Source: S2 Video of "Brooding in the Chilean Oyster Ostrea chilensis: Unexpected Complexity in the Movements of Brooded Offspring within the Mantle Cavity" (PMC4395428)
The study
Females of this oyster keep their young in the pallial (mantle) cavity, where the gills and labial palps also handle food, for about eight weeks. The authors pass an endoscope (2.5 mm tip) through a hole cut in the shell of live adults and film food and young inside brooding and non-brooding animals.

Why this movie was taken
It is a view inside a female brooding early embryos (in the study: no shell or very early shell, 2-4 weeks of incubation, mean size about 275 µm). The oyster sits in seawater at 17-18 °C with Isochrysis microalgae as food. Single endoscope view, round field, lit by a xenon lamp, with no fluorescent marker; red plastic particles were added in the study to trace flow, but it is not stated whether they appear here. Printed labels name the embryos and, in the last frame, mark anterior (top) and posterior (bottom). Gill parts are not labelled in the frames supplied. No clock or scale bar is shown; frame interval and playback speed are not stated.

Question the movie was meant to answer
What happens to early embryos in the female's pallial cavity: do they change position, and if so where, in which direction and how uniformly?

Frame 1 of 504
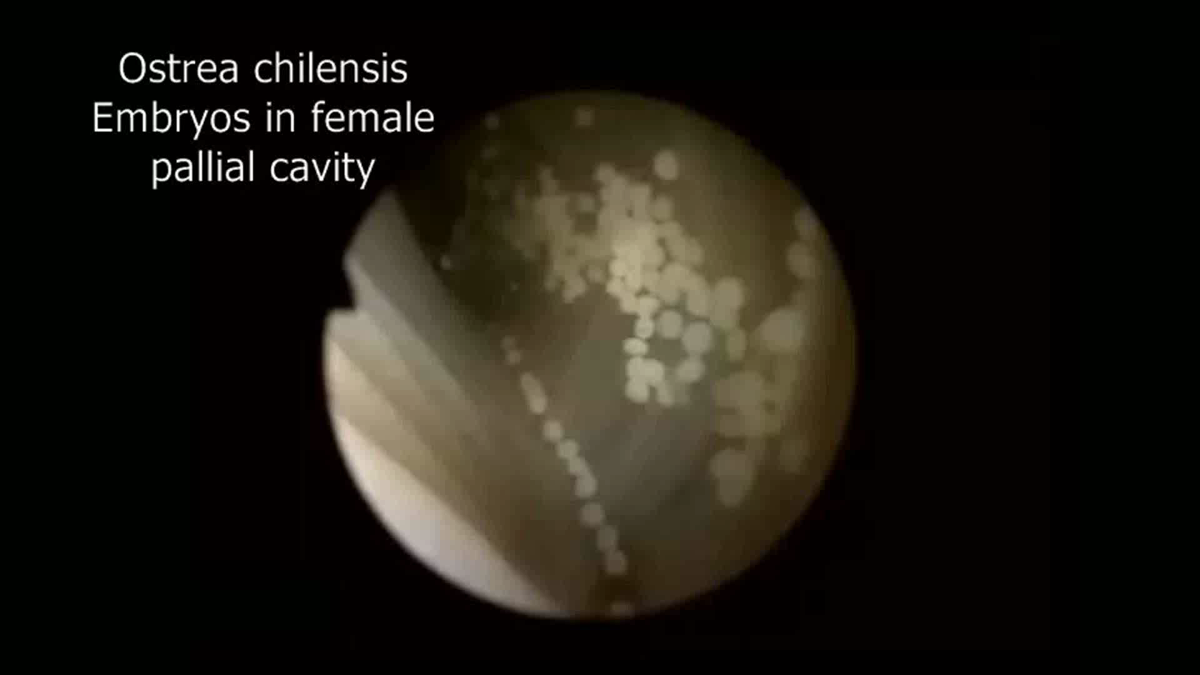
This oyster broods its young on its feeding apparatus. In bivalve gills, lateral cilia pump water through the lamellae, while frontal cilia carry captured particles to ciliated food grooves at the gill's margin or base, and these lead forward to the labial palps. Early embryos, about 275 µm across here and with little or no shell, probably have weak propulsion of their own, so any sustained travel would depend largely on the mother's cilia and pallial currents. The experiment asks whether that machinery carries embryos as it carries food, along which paths, and how uniformly.

At the start, the brood is loose and unevenly distributed. Many pale, rounded embryos gather in an irregular, partly touching group, with others scattered nearby, so they are not packed into a fixed, encapsulated mass. Their differing apparent sizes mostly reflect distance from the endoscope. Separately, about a dozen embryos line up nearly single file beside a smooth, pale fold of maternal tissue. That row suggests a narrow guiding channel, possibly a food groove, while the faintly striped surface under the group may be a gill lamella; neither is labelled. One frame cannot show whether any embryo is moving, or in which direction.

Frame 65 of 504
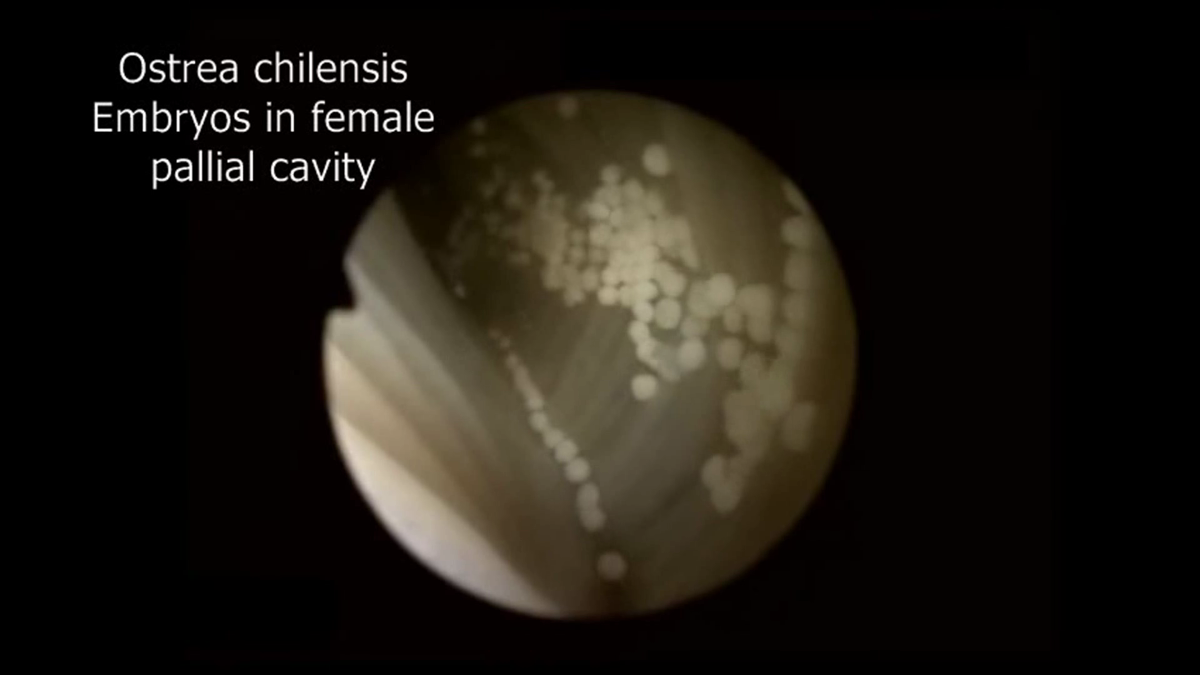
The oyster is carrying the single-file embryos along the pale fold while leaving most of the loose brood nearly in place. The file advances slowly and steadily, deeper into the cavity, by roughly one to one and a half embryo diameters. Its members keep their order, and the trailing embryo keeps its gap, so they probably share one conveyor. If the anterior label in the last frame applies here, this travel is anteriorward, strengthening the food-groove reading. The fold itself barely shifts, so movement of the tissue or endoscope cannot explain it all. Ciliary transport by the mother is the likeliest cause, though the cilia are not resolved and a local current could contribute.

In the group, the lowest embryo stays put while neighbours shuffle and close gaps, and those on the far side of the group from the fold also rearrange. These embryos probably sit in weaker or conflicting flow. Transport is therefore uneven: directed in the file, mostly local jostling elsewhere.

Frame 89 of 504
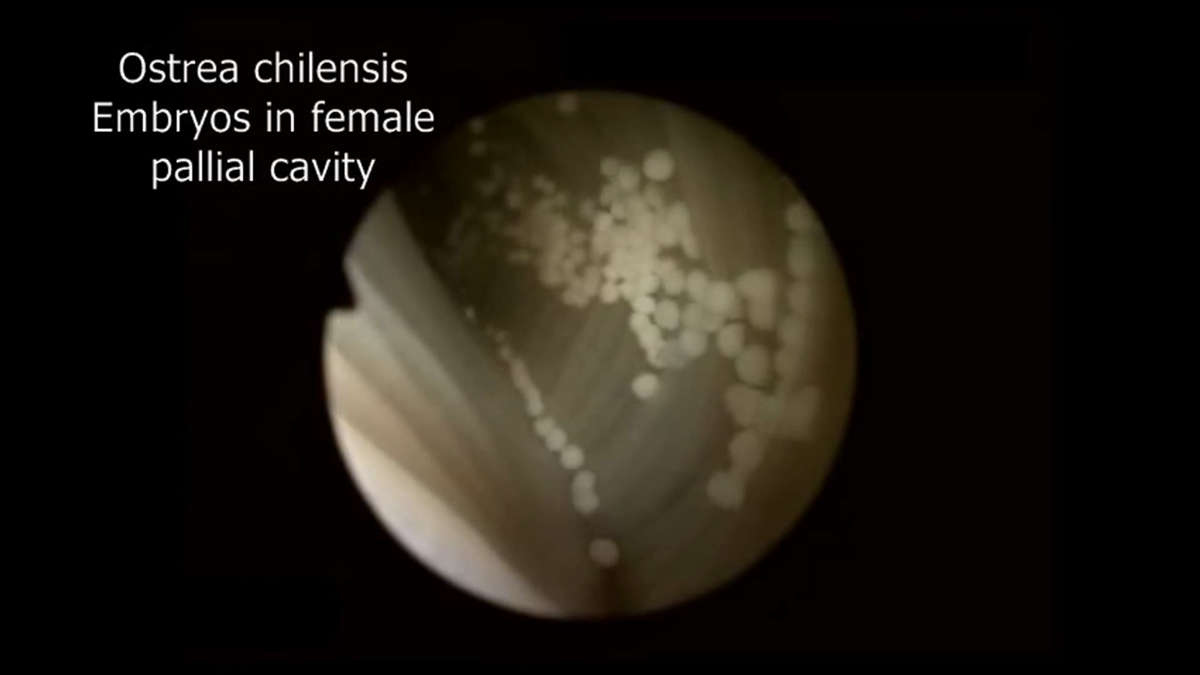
The oyster keeps conveying the filed embryos anteriorward along the fold at a nearly unchanged pace. They gain about half an embryo diameter, roughly what the earlier rate predicts, and keep their order, with the straggler still trailing behind a similar gap. Such even motion fits continuous ciliary transport better than intermittent swimming or muscular twitches, although cilia remain unresolved and steady water flow could produce the same pattern.

On the group's far side, several embryos also shift anteriorward by a fraction of a diameter, while a neighbour nearer the group's centre edges slightly the other way. The clump there loosens, so individual embryos become easier to distinguish. This refines the last note: movement there is not purely random jostling but includes a weak anterior drift, probably disrupted by collisions and locally different currents. The lowest embryo of the central group still hardly moves, perhaps resting on tissue or in slack water, so transport remains strongly dependent on position.

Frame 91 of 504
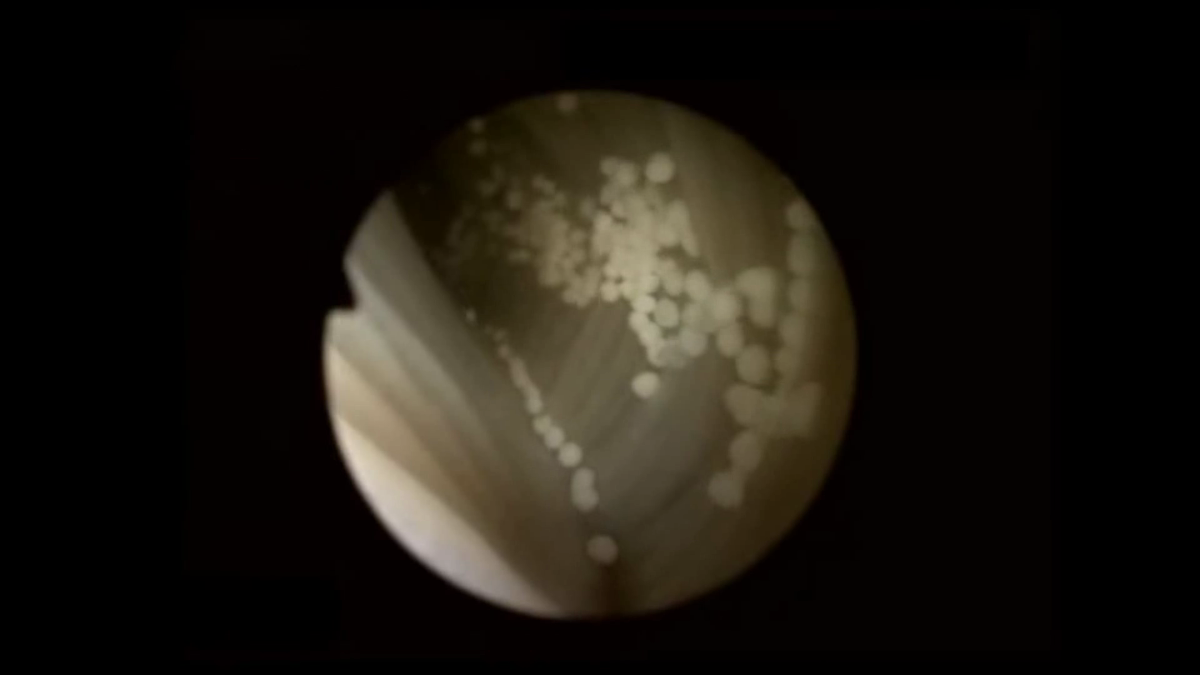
The brooding system did not visibly change over these two frames. The filed embryos lie a hair further forward along the fold, as their earlier slow pace predicts, but so small a shift is close to frame-to-frame flicker and cannot confirm the rate. They keep their order and the straggler its gap. The loose group, its lowest embryo and the embryos on the far side hold essentially the same arrangement.

The lack of any sudden jump in embryos or maternal tissue means the oyster made no obvious muscular contraction, such as a valve clap or gill twitch, in this brief interval. That is compatible with slow ciliary conveyance, but too short to distinguish it from gentle water flow.

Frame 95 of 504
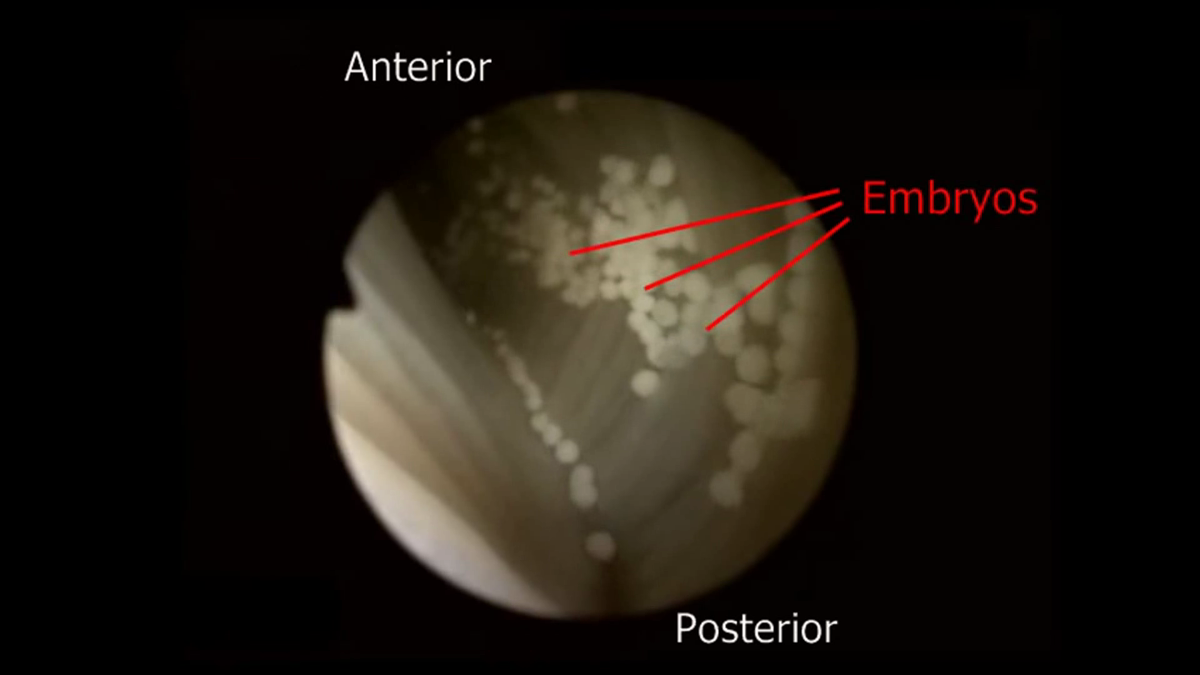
The brood's behaviour is essentially unchanged, but its direction of travel can now be read with more confidence. The anterior and posterior labels appear over this same view, so the file's travel along the maternal fold is indeed anteriorward, toward where the labial palps lie in bivalves. This supports the conditional reading in the earlier notes and is what a food groove would do, although the fold itself remains unnamed.

The filed embryos, straggler included, edge forward together by a small fraction of a diameter. That is in keeping with their slow pace, but too little to measure a rate. The loose group, its lowest embryo and those on the far side keep their arrangement.

The embryo labels point only into the loose group, so calling the filed bodies embryos still rests on their matching look. Maternal ciliary transport remains the likeliest driver, with local water flow not excluded.

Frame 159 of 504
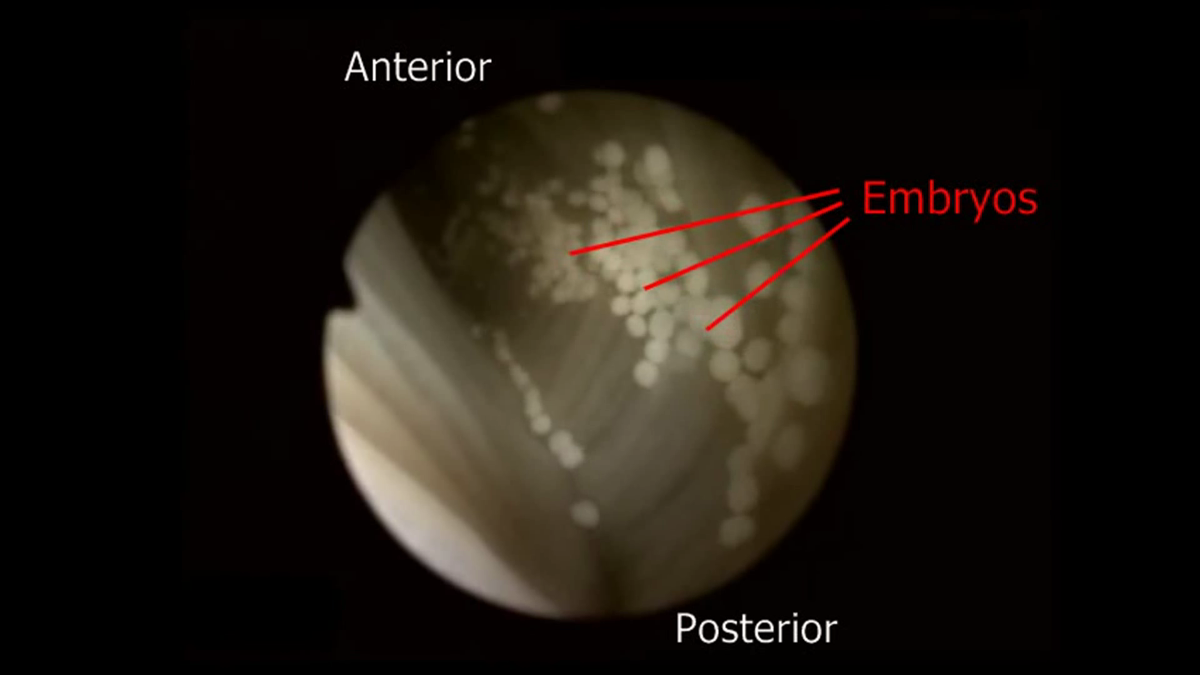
The oyster is now moving embryos in opposite directions within one small region of the pallial cavity. Along the fold, the file and its straggler travel a further embryo diameter or slightly more anteriorward, in order and at about their earlier pace, while the fold stays still.

On the group's far side, the chain nearer the centre slides steadily posteriorward, its hindmost embryo by about one diameter. Just beyond it, another embryo travels anteriorward by more than a diameter, and the clump between them pulls apart. My earlier "weak anterior drift" there was too simple: these are adjacent, opposed movements. Such simultaneous divergence argues against a shift of the endoscope or a single bulk current. Probably neighbouring ciliated surfaces, or a recirculating eddy between lamellae, push embryos different ways; embryo swimming could contribute.

The central group mostly rearranges, with its lowest embryo creeping anteriorward by a fraction of a diameter, so it is held back rather than fixed.

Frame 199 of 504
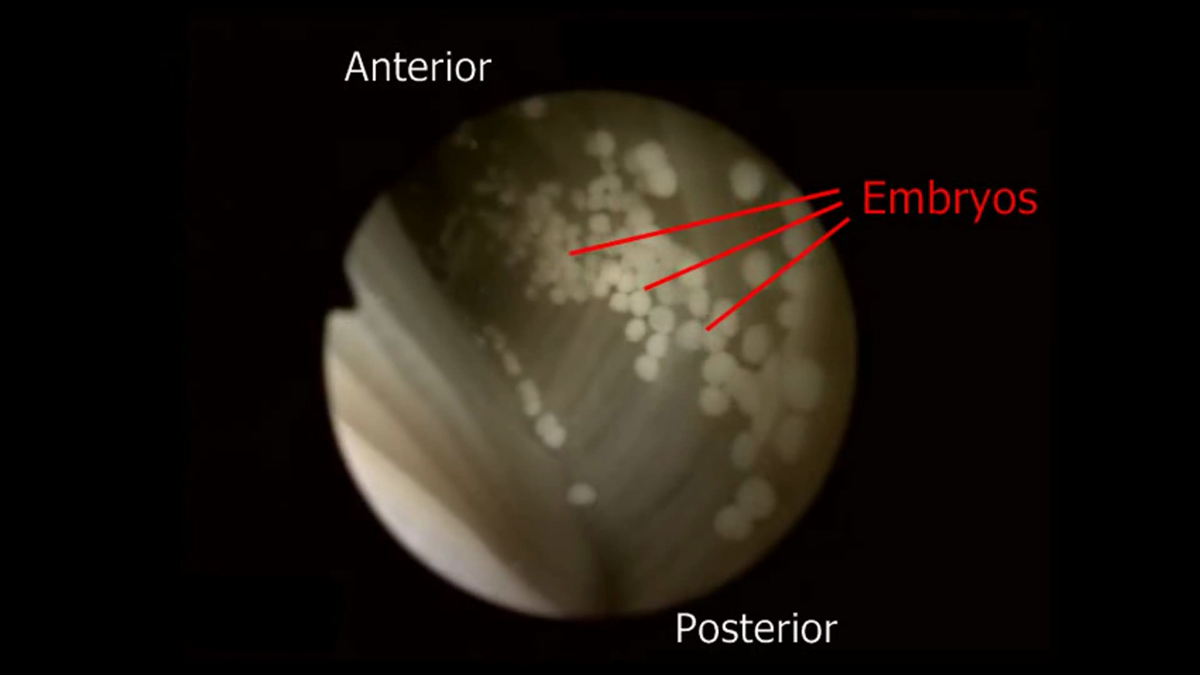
The mother keeps neighbouring embryos moving in opposite directions, so the opposed traffic is sustained rather than a brief rearrangement. On the group's far side, two touching embryos slide posteriorward together by a little over one diameter and emerge along its edge. Farther out, one embryo travels steadily anteriorward by about a diameter, while others there gain only a fraction. The hindmost embryo of the posteriorward chain has stalled, even edging back, as its neighbour shifts sideways, so that path is not a continuous conveyor like the fold.

The file moves about another diameter anteriorward, in order, while the fold stays still. The central group's lowest embryo barely creeps.

In other oysters, frontal cilia sweep material across gill lamellae to anteriorward tracts. The posteriorward embryos may be on such a cross-gill leg viewed obliquely, or in a return eddy; with no cilia or tracer resolved, these remain guesses.

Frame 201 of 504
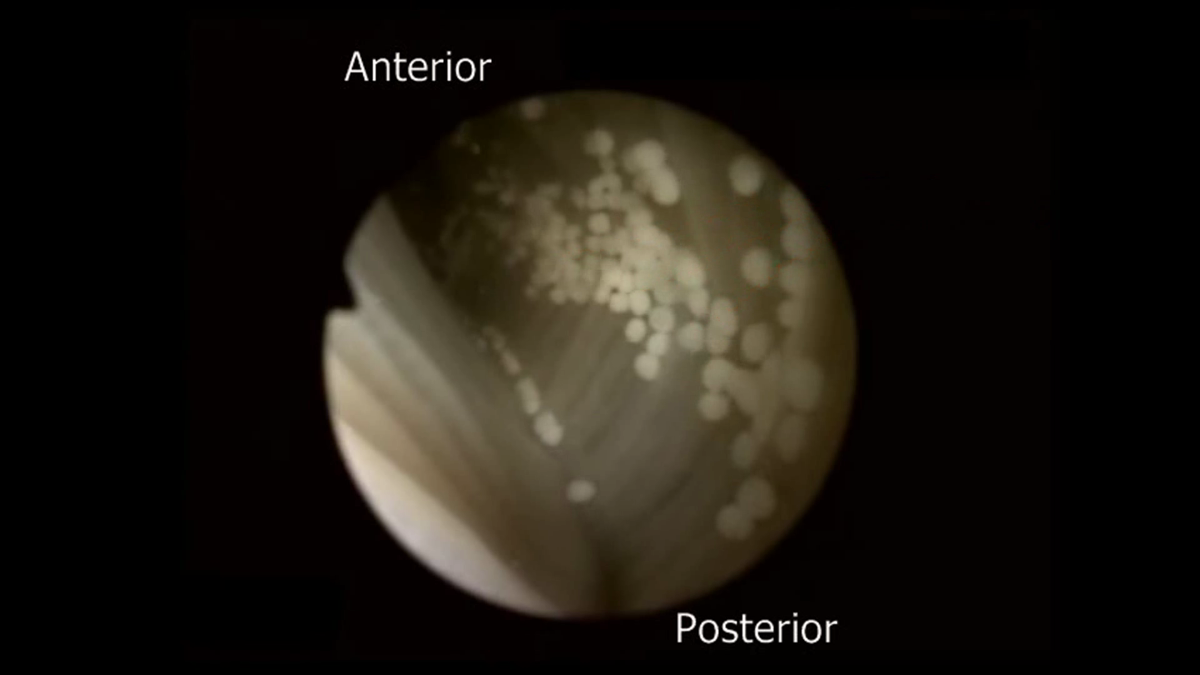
The brood did not clearly reorganise in this brief interval, so the oyster's uneven transport simply appears to continue. The file and its straggler sit a hair further anteriorward along the still fold. On the group's far side, the outermost embryos edge anteriorward while the touching pair that emerged along the clump's edge shifts slightly posteriorward. The hindmost embryo I called stalled does not follow the pair; it only nudges sideways and a trace anteriorward. These displacements are at most a fifth or so of a diameter, too little to measure a rate. Their opposed directions nevertheless match the earlier traffic and are hard to explain by a shift of the endoscope.

With the embryo label gone, several embryos can be seen lined up along a paler strip at the far edge of the cavity view. They were already there, so this is not a new arrival. They may follow a second tissue margin, but neither their path nor what moves them is established here.

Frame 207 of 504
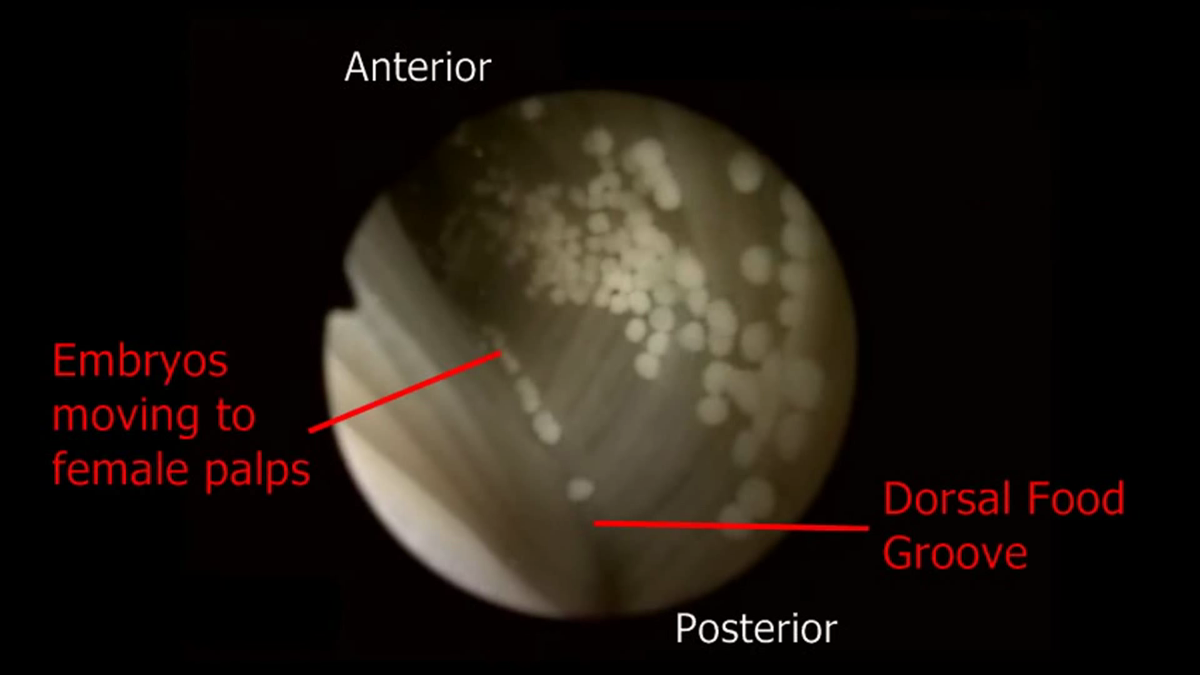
The mother is carrying the filed embryos along her dorsal food groove, which the authors now name here, labelling the file as embryos moving to her palps. This settles two points earlier notes left open: the filed bodies are embryos, and their channel belongs to her feeding apparatus. The palps are not identified in view, so arrival there is the authors' reading.

The file and straggler edge anteriorward by only a sliver of a diameter, compatible with the slow pace seen before, and the loose group keeps its arrangement.

In other oysters, the dorsal tracts at the gill base carry particles as a water-borne slurry, while the ventral grooves carry mucus-bound cords. These embryos travel with gaps and no visible strand between them, which fits the dorsal mode. My contrast between ciliary transport and water flow was therefore too sharp: groove cilia probably drive the very water that carries them.

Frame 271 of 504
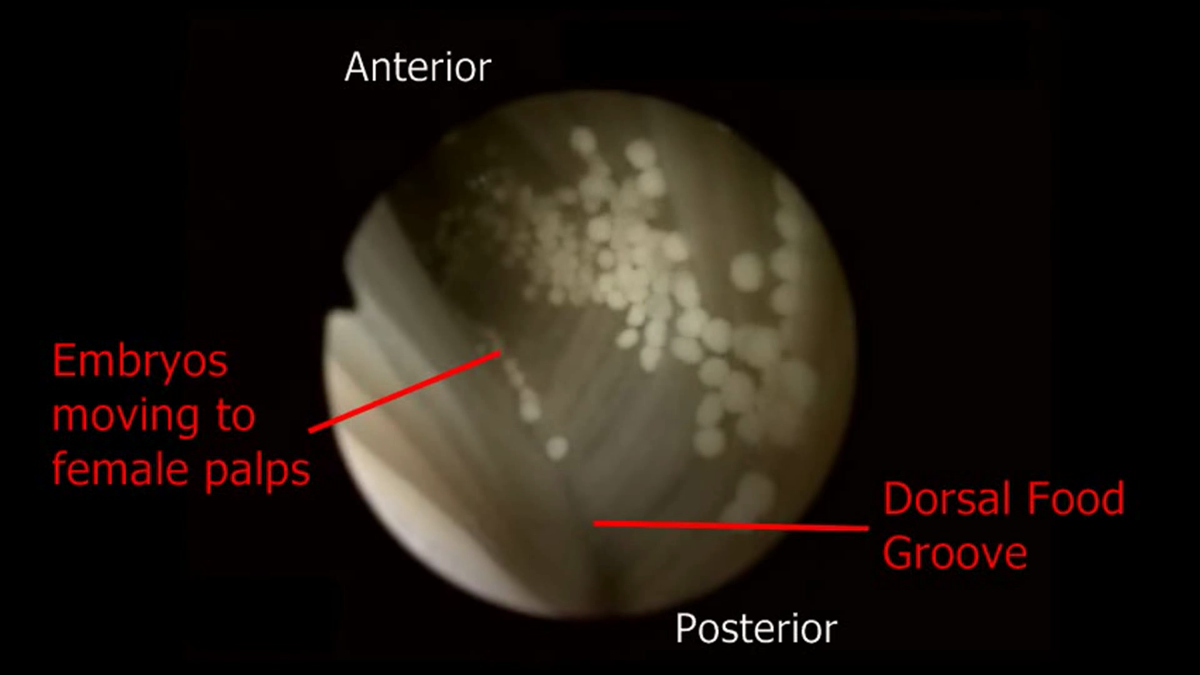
The mother moves her brood by separate routes, and they do not visibly feed one another here. In the dorsal groove, the file goes about one and a half embryo diameters anteriorward, but the straggler covers a little over two and closes part of its gap. Foreshortening may exaggerate this, yet it qualifies my "shared conveyor" of constant spacing: groove-carried embryos can probably travel at different speeds, as expected for bodies suspended in a slurry rather than bound in a mucus cord. No embryo enters behind the straggler.

On the group's far side, an embryo separates from a touching pair and slides posteriorward by about two diameters, slowing as it meets the crowded edge. Beyond it, the leader of the pair that earlier emerged along the clump's edge goes about one more diameter and then stops, while the hindmost embryo that had already stalled farther back stays almost where it was. This stop-start motion probably reflects crowding or weakening flow. Meanwhile an outer embryo leaves view anteriorward while its neighbour hardly moves. The central group's lowest embryo also stays nearly put, so currents still differ over short distances.

